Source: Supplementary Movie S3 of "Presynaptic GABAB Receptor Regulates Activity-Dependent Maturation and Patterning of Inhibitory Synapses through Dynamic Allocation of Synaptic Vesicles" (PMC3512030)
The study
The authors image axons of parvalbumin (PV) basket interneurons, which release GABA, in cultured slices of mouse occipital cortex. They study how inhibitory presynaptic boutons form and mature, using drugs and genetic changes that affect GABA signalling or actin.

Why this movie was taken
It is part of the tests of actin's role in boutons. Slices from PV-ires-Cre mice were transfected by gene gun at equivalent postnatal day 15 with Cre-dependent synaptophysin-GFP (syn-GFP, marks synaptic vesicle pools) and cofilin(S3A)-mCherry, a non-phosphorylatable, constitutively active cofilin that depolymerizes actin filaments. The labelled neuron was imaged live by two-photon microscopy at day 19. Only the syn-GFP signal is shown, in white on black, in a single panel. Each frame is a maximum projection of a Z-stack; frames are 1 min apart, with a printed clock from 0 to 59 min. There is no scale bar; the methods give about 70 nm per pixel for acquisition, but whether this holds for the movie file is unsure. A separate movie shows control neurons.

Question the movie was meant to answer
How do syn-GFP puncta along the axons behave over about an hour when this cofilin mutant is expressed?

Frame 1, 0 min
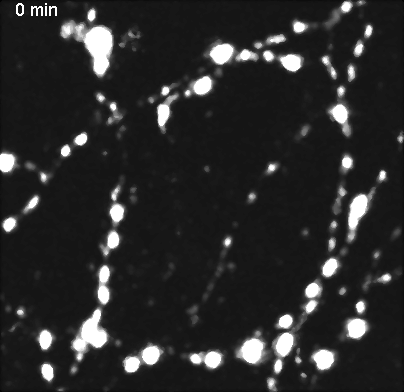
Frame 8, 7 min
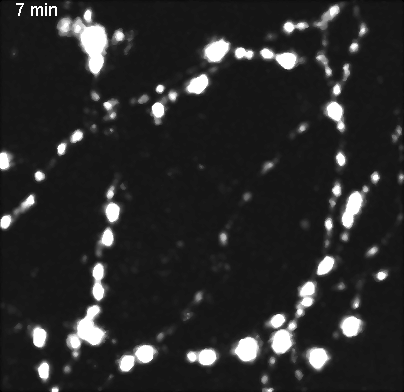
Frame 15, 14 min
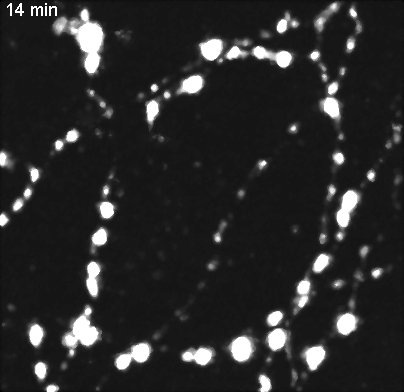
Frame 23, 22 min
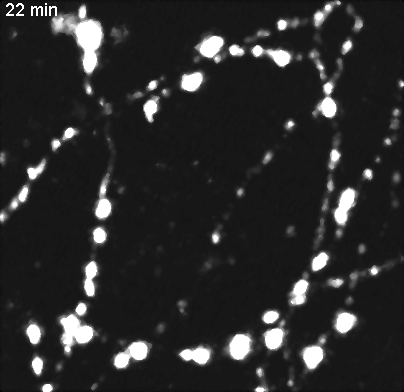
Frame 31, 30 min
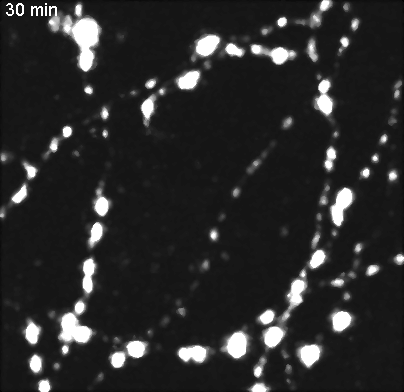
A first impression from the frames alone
A small vesicle pool appears in an empty gap and lasts about half an hour: possible birth of a bouton. Seen: at 0 to 1 min the gap holds no distinct punctum. Faint syn-GFP appears there at about 15 to 23 min, a punctum at 25 to 26 min and a bright one at 28 min. It is present in every shown frame to 59 min, weakest at 42 min and brighter from 45 min on. Most small puncta here last minutes, so this is a rare small pool that seems to stabilise. It falls partly within one steady-focus stretch (10 to 30 min) and survives two refocusing jumps. Inference: a new trapping or release site can be set up despite active cofilin. The notes describe losses and exchange here, not this lasting gain.

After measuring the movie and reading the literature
A lasting vesicle cluster forms between two boutons
In one inhibitory axon with weakened actin, a small cluster of synaptic vesicles gathered in a nearly empty gap between two existing boutons and stayed for over half an hour, a kind of event the authors already count as a rare 'new' punctum in other cells, and one that happened at three places in this movie.

Two limits first: this is one cell, and no Z-stack or synapse marker is available, so neither depth nor release can be tested.

Small vesicle pools on developing inhibitory axons come and go. The first reader saw one that appeared between two boutons and stayed, in a neuron whose actin is weakened by active cofilin.

That event is real. In globally registered images the site reads 71 grey levels in frames 1-13, 110 in 14-24, about 200 in 25-42, 127 in a brief near-loss at 43-44, and 244 from 45 to 60. A separate peak is present in all 36 frames from 25 on, and its late position scatters by about 1 px. Onset avoids the registration breaks at 11, 31 and 51, and overall brightness is steady.

The surroundings were not still. The upper bouton's edge moved about 5 px away and the doublet's about 2 px, more than regional stretch predicts. Locked to the moving bouton, the site wrongly looked occupied from the start; in the tissue frame the gap was nearly empty. I therefore prefer local accumulation of mobile vesicles at a fixed shaft site. Budding from the doublet remains a serious rival: the first bumps touch it, though its saturated area rises instead of falling. A long ON phase of a recurring punctum cannot be excluded within an hour. A trapping or release site, and any role of cofilin, are untested.

The event is not unique. Two more sites in this movie gain lasting puncta, one near the image edge, making 3 of 52 late puncta. In four other movies, 0 gains were confirmed: all five candidates were pre-existing or shifted puncta, although the screen recovered 20 of 20 planted bright puncta in each. With one cell per condition this is only a lead. Nor is persistence exceptional: 6 of 34 small puncta followed from frame 29 were present in at least 90% of later frames.

The paper names the class. Table 1 counts 'New' puncta as 1 of 288 in wild type and 2 of 370 in knockout, Fig 2C shows one, and Fig 1F shows a bouton splitting. For S3A it reports loss, motility and splitting. Fig 7A uses this field but its crop stops short of the site, and 7E plots losses only. Lasting new inhibitory boutons are also known from hippocampal slices (PMC3693093).

So this is a new case of a known kind. What remains is whether active cofilin raises lasting gains as well as losses: count gains blind, in Z-stacks, across several S3A and control cells.

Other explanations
1. Budding or splitting from the doublet's upper bouton (about 28%). For: bump on its edge in frames 14-24, splitting typical of S3A cells. Against: its edge moves only about 2 px, and the doublet's saturated area rises (180 to 237 px) instead of falling; saturation makes this weak.
2. Long ON phase of the paper's 'recur' class (about 12%). For: early flicker, dip at 43-44; Fig 2F has a few ON phases of about 30-36 min. Against: mean ON is 8.44 min. An hour cannot separate it from a true gain.
3. Unmasking of an existing spot by bouton sliding, rotation or depth change (about 5%). For: the gap widens by about 5-6 px. Against: early disc is 71 against 244 late, no focus break at onset, and regional stretch is at most 0.5 px. Needs the Z-stack, which is not available.
4. A second axon crossing in projection: a strand passes beside the upper bouton in frames 17, 26, 34. It would change the owner of the spot, not its existence. Not excluded.

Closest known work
Nearest opened: PMC3512030 (source). Same assay and a named 'New' class. Left as new: lasting gains in an S3A cell, with timing.
PMC3693093 (opened by passages): hippocampal GAD65-GFP axons; Fig 1C1 legend describes a new bouton persisting to the end; 1.8 splits per 100 um in 4 h. Same: lasting gain on inhibitory axons. Differs: GFP fill, 30-min sampling, no cofilin.
PMC2908741 (opened by passages): vesicle superpool, about 4%/min leaves terminals for extrasynaptic sites. Same: plausible supply. Differs: hippocampal neurons, no cofilin.
PMC13225912 (opened by passages): split, merge and stability scores of GAD65-GFP boutons over 1 h. Differs: Sema4D, dissociated culture.
Abstract only: PMC3362565 (actin disruption reduces vesicle diffusion at synapses), PMC7578807 (axonal vesicle traffic relies on actin), PMC3203908 (cofilin at excitatory synapses).

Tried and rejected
An earlier version of this report favoured budding and said the gap was not empty. That rested on locking images to the upper bouton, which itself moves; the tissue-frame test reversed it. Axis kymograph peaks failed after frame 40 because of saturation. Vesicle loss from the parent bouton could not be measured: saturated, and its area rises. The gain and loss candidate counts (8 and 4 in the main movie, 0-3 elsewhere) are not used as statistics: the x293 site is counted twice, and three other main-movie candidates (x382, x39, x354) look on the sheet like shifted or passing puncta; x328 looks like a recurring or splitting neighbour. Planted gains were bright and isolated, so recall of faint gains close to boutons is untested. Candidate counts barely change with threshold.

